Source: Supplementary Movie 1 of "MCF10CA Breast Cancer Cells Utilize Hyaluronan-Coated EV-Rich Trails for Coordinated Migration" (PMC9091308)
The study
The authors compare two human breast cell lines of the MCF10 series, non-malignant MCF10A and malignant MCF10CA, in hyaluronan production, extracellular vesicle release and migration.

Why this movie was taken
It is an example of the single-cell tracking, here of untreated MCF10A cells in a 96-well plate, filmed in an Incucyte live-cell imager. By the Methods, nuclei carry NucLight Rapid Red, apparently shown here in grey. One field, with TrackMate (ImageJ) output overlaid: circles appear to mark detected cells and coloured lines their trajectories. The meaning of the line colours is not stated. Much the same lines are present in the first and last frames, so they seem to show whole tracks rather than growing paths. 25 frames; the Methods give one image every 20 min for 8 h, but the caption says 12 h, so timing is unsure. No scale bar or clock.

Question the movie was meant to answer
How do individual MCF10A cells move over several hours, and how do their directions of movement relate to one another?

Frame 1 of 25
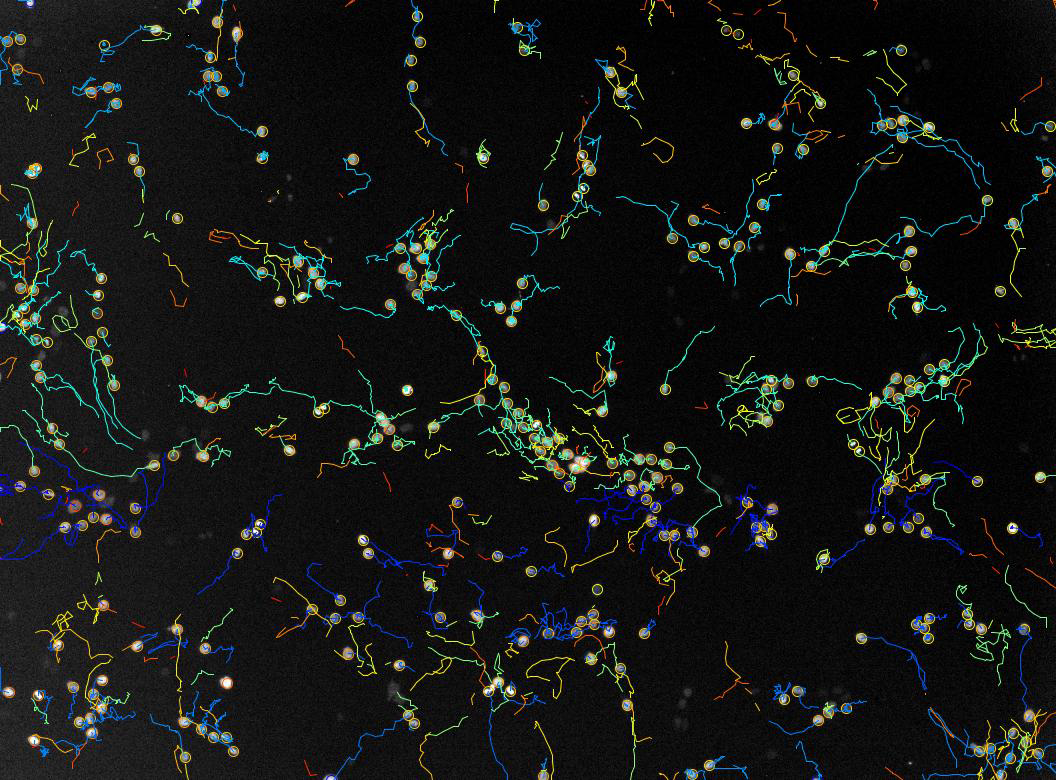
These are probably MCF10A cells, non-malignant human breast epithelial cells, spread sparsely on the well floor. Only their nuclei are labelled, by a DNA dye, so each circled spot stands in for a cell whose edges, protrusions and contacts are invisible. In other work, such cells crawl by pushing out actin-rich lamellipodia, gripping the substrate through integrins and pulling the rear forward with myosin; EGF in their usual medium stimulates this. E-cadherin junctions can hold neighbours together and couple their polarity, while isolated cells steer more independently. The experiment asks how persistently each untreated cell travels and whether neighbours share a direction.

At the start, the population is far from a closed sheet: nuclei form loose islands, a dense band near the centre and short chains, with single cells between them and wide open ground available. Brighter, compact nuclei may belong to rounded, dividing or dying cells, or to overlapping ones, which one frame cannot settle. The overlaid tracks seem to cover the whole recording, so they preview movement: some are long and fairly straight, others tangle locally, and a few neighbours run nearly parallel, while the field as a whole shows no common heading. Short fragments may reflect lost detections rather than cells stopping.

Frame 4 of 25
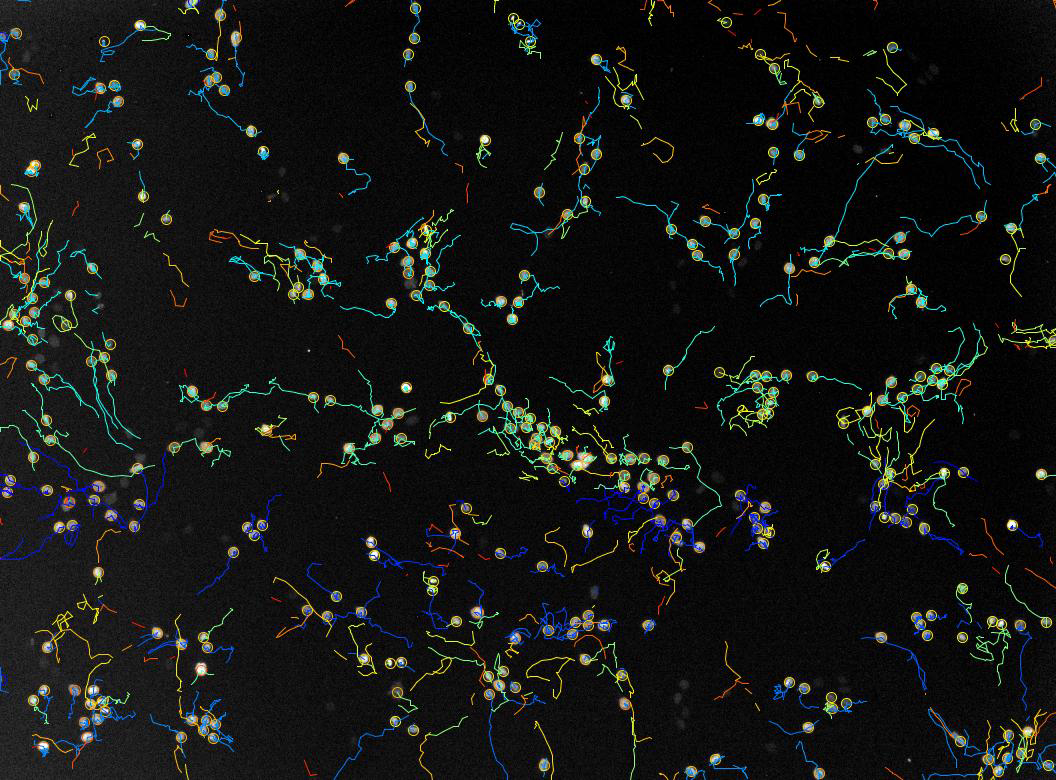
Some of these cells are dividing as well as crawling, which settles part of the doubt about the bright, compact nuclei. Left of the central band, two such nuclei that started almost touching move apart and look less condensed, as expected of daughters whose chromatin relaxes while they respread. Below the band, another nucleus becomes bright and compact, then is replaced by two adjacent ones, most simply chromosome segregation in mitosis. The first separation between sisters is therefore probably spindle-driven and should not be read as migration.

Elsewhere, most nuclei shift by less than one nuclear diameter, about one in ten by more than one and a half, and the islands persist, perhaps because cell contacts hold neighbours together. A cell at the right end of the central band advances into open ground, while a cell on the far left heads the opposite way, so no common direction has emerged. Some visible nuclei lose their circles or never had one, supporting the view that short tracks can be detection gaps.

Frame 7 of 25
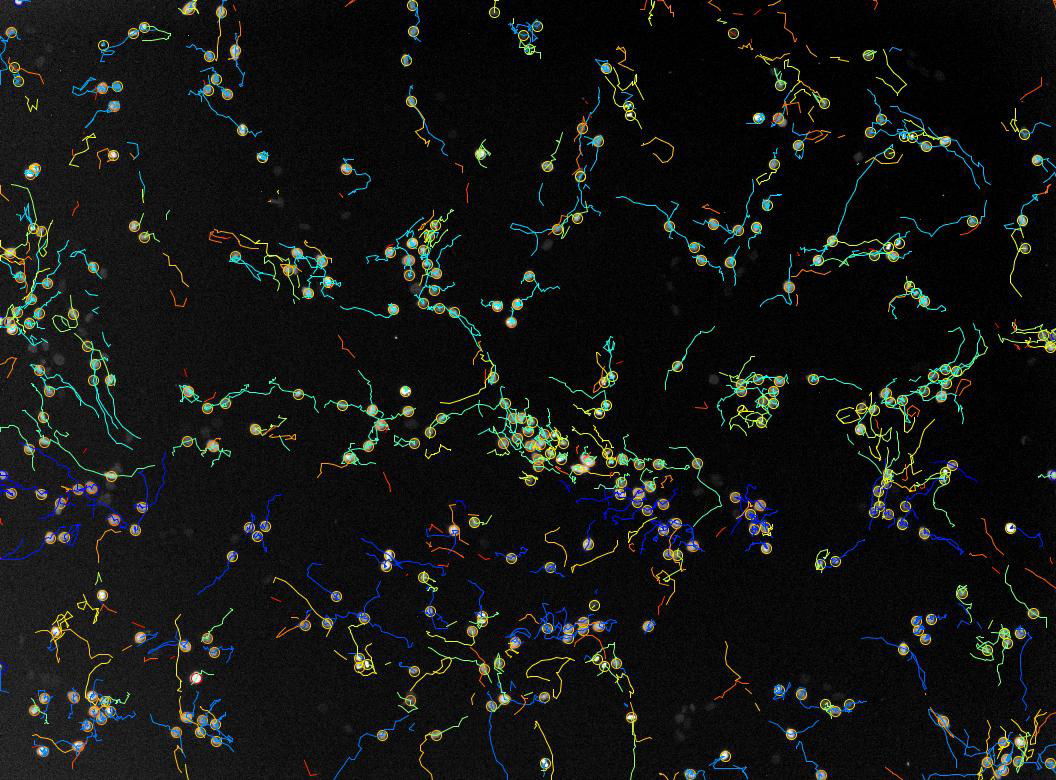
Daughter cells are now turning separation into migration, mostly away from each other. The sister pair noted left of the central band keeps moving apart in opposite directions along one line, to about four nuclear diameters, farther than a spindle could push them, so crawling must have taken over. The pair born below the band also spreads apart, mainly because one sister travels while the other stays near its birthplace. At the left edge of the band another compact nucleus becomes two adjacent ones, a fresh division. In embryonic mouse skin, newborn mesenchymal cells disperse in this way whereas epithelial sisters stay adjacent (PMC10553821), so the behaviour here resembles that of loosely attached cells.

Not all neighbours diverge: below and left of the band, two touching nuclei shift together, probably coupled by junctions, although a binucleate cell would look the same. The cell leading the band's right end bends from a straight outward course to an obliquely downward one, so its polarity can be re-aimed without the cell stopping. One dim nucleus loses and regains its circle while staying put, confirming that detection gaps break tracks.

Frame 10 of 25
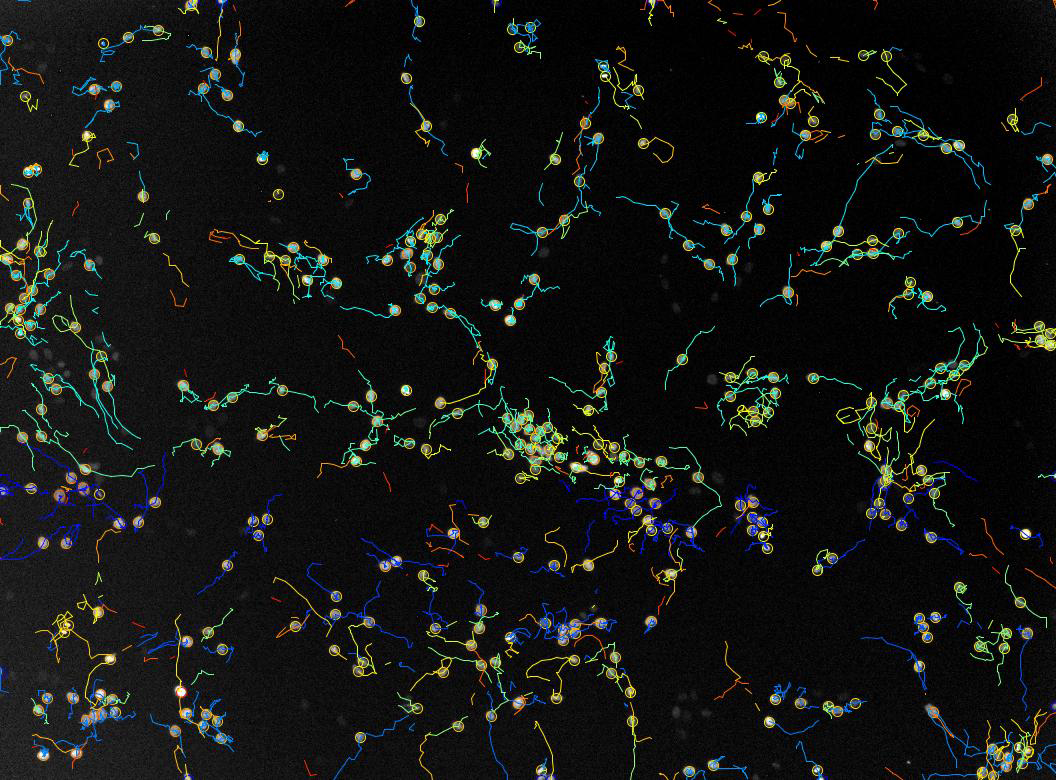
These cells are coordinating over only a few neighbours while still dividing. Near the upper right, two cells one behind the other advance outward along the same arc. Below them, three neighbours in a small group shift together toward the group's other end by nearly two nuclear diameters, while a fourth stays behind. One of the three and the fourth are sisters born just before, so part of their parting is post-mitotic dispersal, although the moving sister has taken its neighbours' heading. At that far end a pair moves up together. Junctions could align these headings, but so could open ground on one side; nuclei alone cannot distinguish them.

The cell leading the central band's right end pauses for about a frame, then heads straight down, continuing the turn it began earlier.

Two more compact nuclei, near the top and at the bottom edge, each become a close pair, most simply new divisions. By contrast, a bright, compact nucleus just above the left arm of the band neither divides nor moves, so brightness alone does not mean mitosis; that cell may be rounded or dying.

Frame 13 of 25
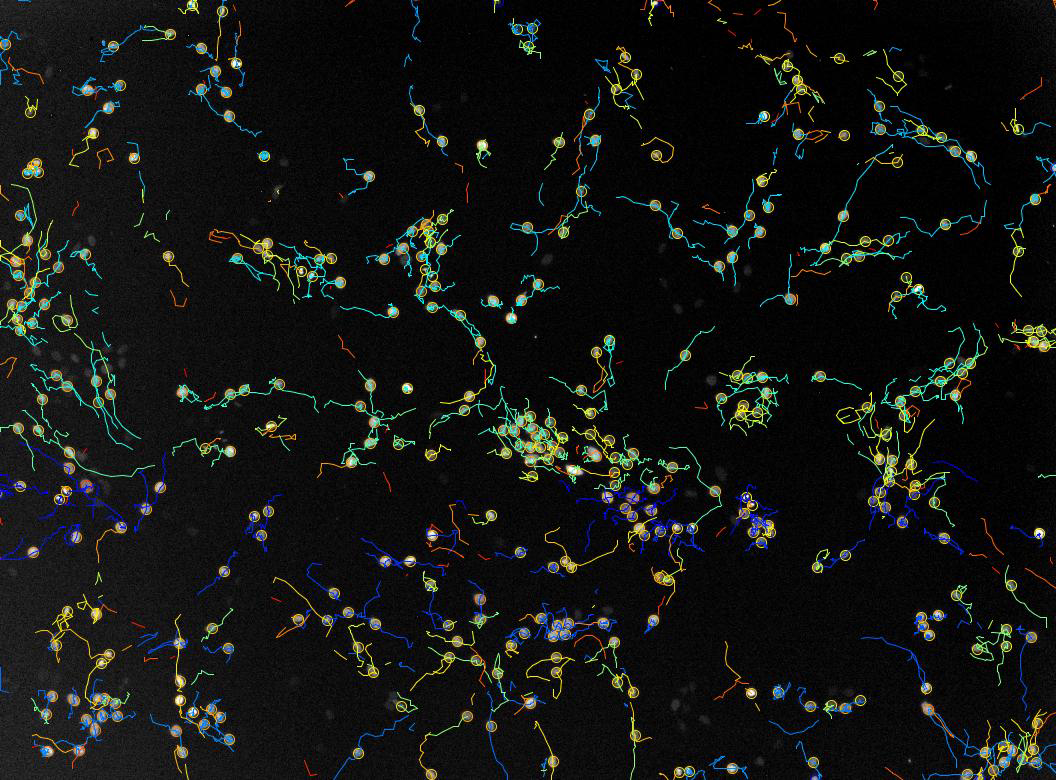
Migration and division now trade off within single cells. Below the central band, a cell that had been travelling downward takes one long step left, of more than a nuclear diameter, and its nucleus is compact and bright as it arrives; one frame later two small nuclei sit side by side, and the pair hardly moves on. At mitotic entry, adherent cells dismantle focal adhesions and round up (PMC9106588), so it probably lost traction before dividing. The same change, from compact nucleus to pair, occurs at the right end of the group beneath the band and in a vertical chain at lower left. The lower-left nucleus had been as bright as the still one above the band's left arm since the start and had nevertheless travelled several nuclear diameters, so long-lasting brightness does not mark a dying cell. Sisters from these divisions are still close, so their separation is not yet clear migration.

Following is also visible. Near the top, two cells advance along the same path, one behind the other, by two to three nuclear diameters. The cell leading the band's right end keeps going outward and downward with another behind it. Junctions could link each pair, but a shared path could too. On the left, two cells move apart, so coordination remains local.

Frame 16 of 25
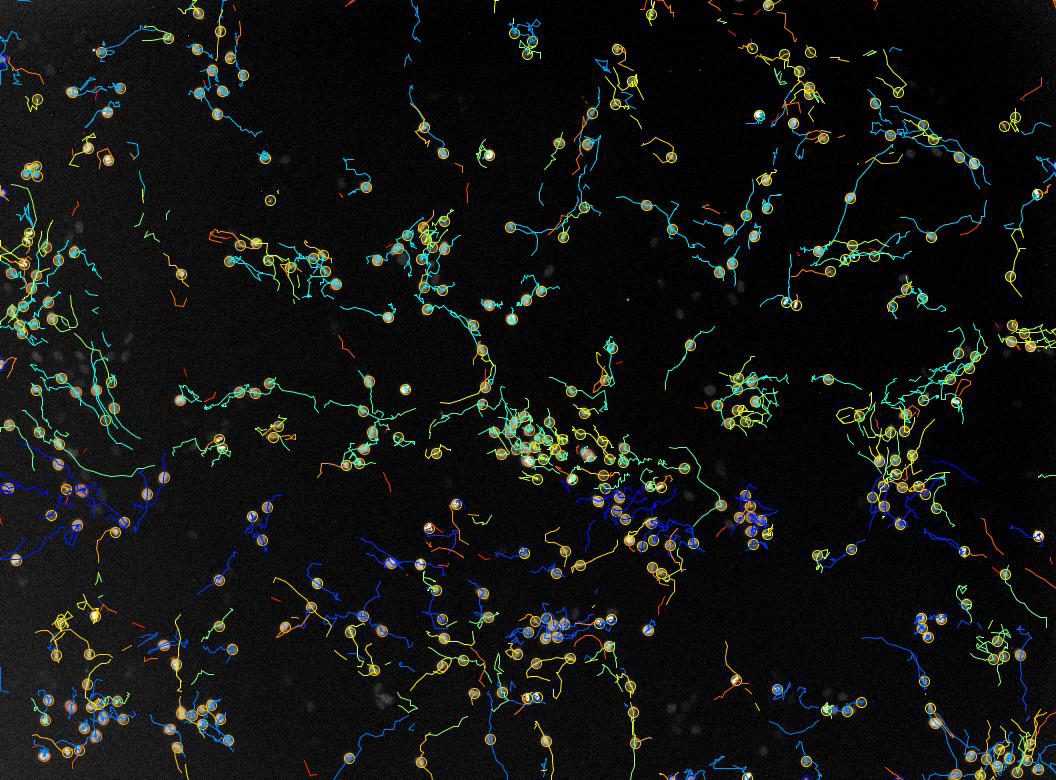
Proliferation keeps interrupting migration, while recent sisters turn their separation into dispersal. In the lower-left chain, the two sisters move apart along the chain to more than twice their earlier spacing. The pair born at the right end of the group beneath the band spreads too, and the leftward-crawling cell's daughters separate, one moving up and the other right. Steady widening after anaphase suggests that the daughters have respread and regained traction. New close pairs appear at the band's lower edge, at the right of the small group below it, in a cell beneath that group and in an isolated cell right of centre, most simply new divisions.

Direction still agrees only locally. On the left, three neighbours move downward on nearly parallel paths, while a cell just below them goes up and outward. The cell leading the band's right end continues slowly downward with its follower still behind. The persistently bright nucleus above the left arm again neither divides nor travels, so it is unlikely to be in normal mitosis.

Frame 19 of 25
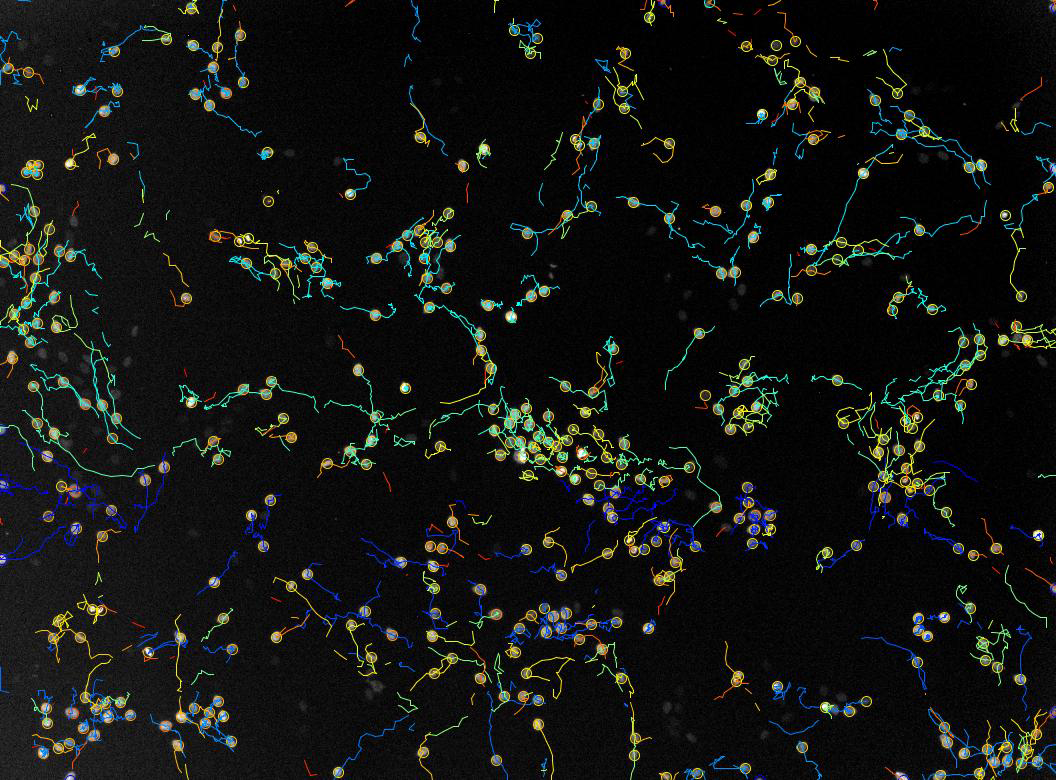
The cells keep cycling and dispersing, and new sisters separate quickly at first, then more slowly. Below and left of the central band, one compact nucleus gives way to a close pair; the sisters' axis then turns and their nuclei dim, as expected when chromatin decondenses. A cell below the right-hand cluster divides similarly and its daughters spread apart, and a new bright pair appears in the upper-left group. The sisters born beneath the group below the band roughly double their spacing, mostly early on, which fits spindle separation and respreading before slower crawling.

Following has two outcomes. Near the top, the front cell of two travelling in line moves ahead and sideways while the other lags, so the gap widens; a shared path may explain them better than a tight junction. On the upper-right arc, by contrast, the follower catches up until the two nuclei travel almost side by side, as a lasting contact would allow. The leader at the band's right end has nearly stalled. On the left, neighbours still descend on near-parallel paths, so agreement in direction remains local.

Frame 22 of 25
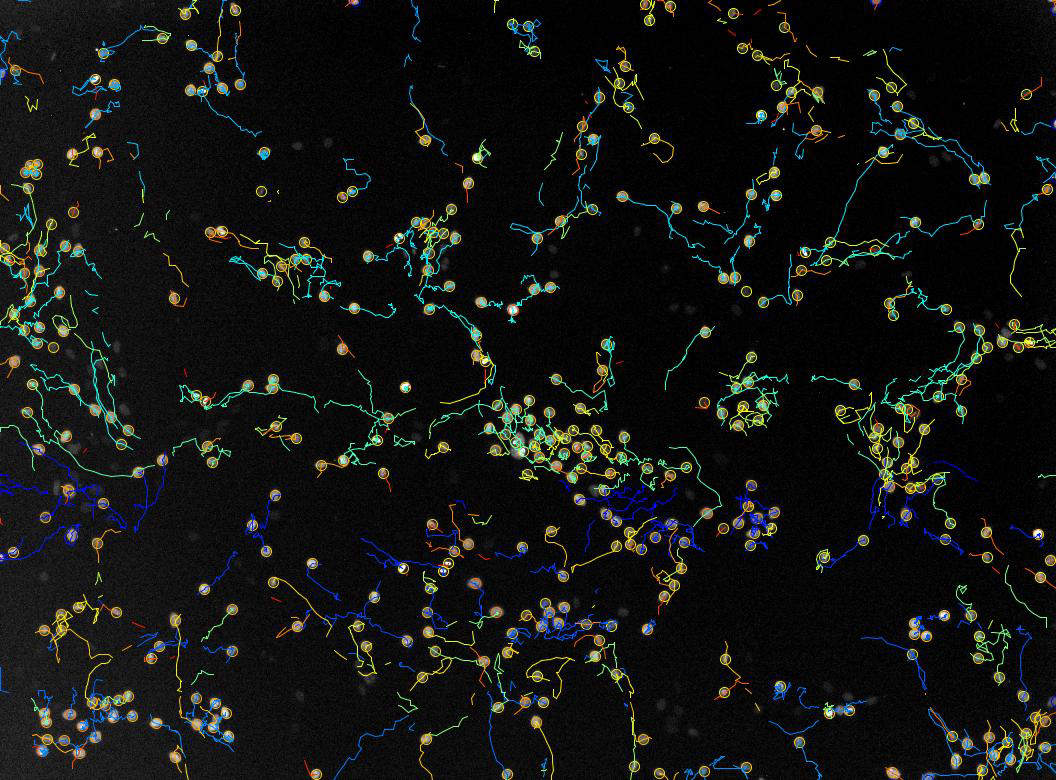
Below the central band, neighbouring cells are in successive stages of division and dispersal. One nucleus becomes bright and compact, then gives way to a close pair, most simply new sisters, while the nucleus beside it also brightens and compacts but has not split. Just above, the sisters born at the previous stage move from touching to about three times that spacing, one up and one down to the right, with a third cell travelling down past them, so they have respread and are crawling. An isolated cell upper left of centre also becomes a pair, so division does not depend on crowding here. In the chain entering the band, one nucleus turns bright without splitting, perhaps entering mitosis.

Migration changes direction without settling on one. The cell that led the band's right end outward now turns back, moving down and inward by about one nuclear diameter, while its follower barely moves. The neighbours on the left keep descending roughly together by a similar distance. Agreement in direction therefore persists locally in one group while a former leader reverses elsewhere, with no shared heading emerging.

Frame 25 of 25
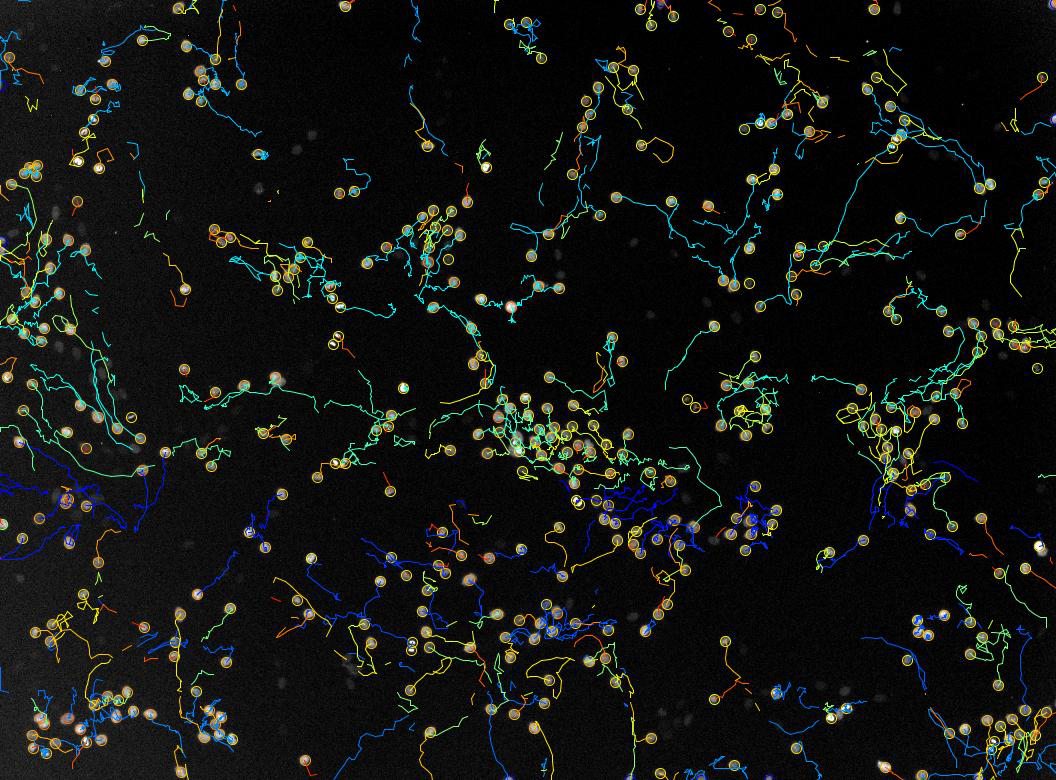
The population ends the recording still dividing while it crawls, with headings shared only locally. In the upper right, a cell crossing the open ground between two groups keeps crawling until it reaches the upper one, condenses its chromatin there and splits beside its new neighbour, the pair's centre then hardly moving. At the right end of the upper-left group, chromosomes condense into a bright bar, probably a metaphase plate, and then become two nuclei that drift slightly apart. An isolated cell below it first edges upward while its nucleus is still dim, then brightens and splits into two compact, parallel bars. Segregation follows visible condensation within about one frame, matching the earlier link between mitotic rounding and lost traction. Cells in the chain left of the band and in the chain entering it also split, as does the compact nucleus left unsplit earlier below the band.

The neighbours on the left keep descending together toward open ground by one to one and a half nuclear diameters, so their shared direction is durable. The former leader at the band's right end speeds up on its return and rejoins the band's lower part, about two nuclear diameters on. A previously undetected dim nucleus beside the descending group condenses into a bright bar and gains a circle, so new tracks can begin without a new cell.

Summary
These cells, probably MCF10A, crawl as individuals and loose groups while continuing to divide, so both processes reshape the population. Only nuclei are labelled; in other work, such movement depends on actin-driven protrusion, integrin adhesion and myosin contraction, with cadherin junctions linking neighbours.

At the start the cells form islands, chains and a dense central band, separated by open ground. By frame 7 (2 h at 20-min intervals, or 3 h if the movie lasts 12 h), sisters from early divisions have moved several nuclear diameters apart. By frame 13 (4 or 6 h), small sets share headings, while a cell below the band has stopped travelling as its nucleus condensed and divided. By frame 19 (6 or 9 h), the cell leading the band's right end has turned and nearly stalled; it then turns back and rejoins the band, whereas neighbours on the left still descend together. New divisions continue to frame 25 (8 or 12 h), and detectable nuclei rise by roughly 30%, through division, entry into the field and brightening of dim nuclei. The population has spread further but has not closed into a sheet or adopted a common direction.

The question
The movie answers the question partly. Cells differ widely: some travel persistently, others wander locally, turn back or stall; the typical nucleus moves less than its own diameter in three frames. Directions agree among small sets of neighbours, such as the descending left group (frames 13–25) and the cells advancing along the upper-right arc (frames 7–25), but not across the field. After removal of whole-field shifts, automatically tracked nuclei one and a half to three diameters apart have a mean heading cosine of about 0.1 in frames 1–7 and 0.3–0.5 afterwards; beyond about six diameters it is near zero. Sisters often diverge (frames 4–7 and 16–22).

Junctional coupling, shared paths and open ground could each explain local agreement, and nuclear images cannot separate them. Divisions and missed detections break tracks, the line colours are unexplained, and speed lacks a scale and certain timing. MCF10CA is not shown.

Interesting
1. Sisters often leave in opposite directions, farther than spindle separation should carry them (frames 4–7 and 16–22). Division may set their initial polarity and help disperse cells, as in embryonic skin mesenchyme (PMC10553821). I am fairly sure of the divergence, less of its cause. Sister angles could be compared with unrelated neighbours, with actin and centrosomes imaged and Arp2/3 inhibited after division.

2. One cell leaves the lower of two upper-right groups, crosses about ten nuclear diameters of open ground to the group above (frames 7–24), and divides on arrival (frame 25). It could be following a secreted cue or matrix track, or simply moving persistently. I am sure of the path; attraction is a guess, and the timing of division may be chance. Many such crossings could be compared with random-walk simulations, then repeated under flow or after hyaluronidase.

3. A compact, bright nucleus above the band's left arm stays almost still throughout, without dividing. An equally bright one at lower left crawled several diameters and divided at frames 11–12, so brightness alone is not damage; the stillness is what sets the first apart. It may be dying or arrested, perhaps through dye toxicity, but its state is unknown. Caspase and phospho-histone H3 markers, plus a dye-dose series, would test this.

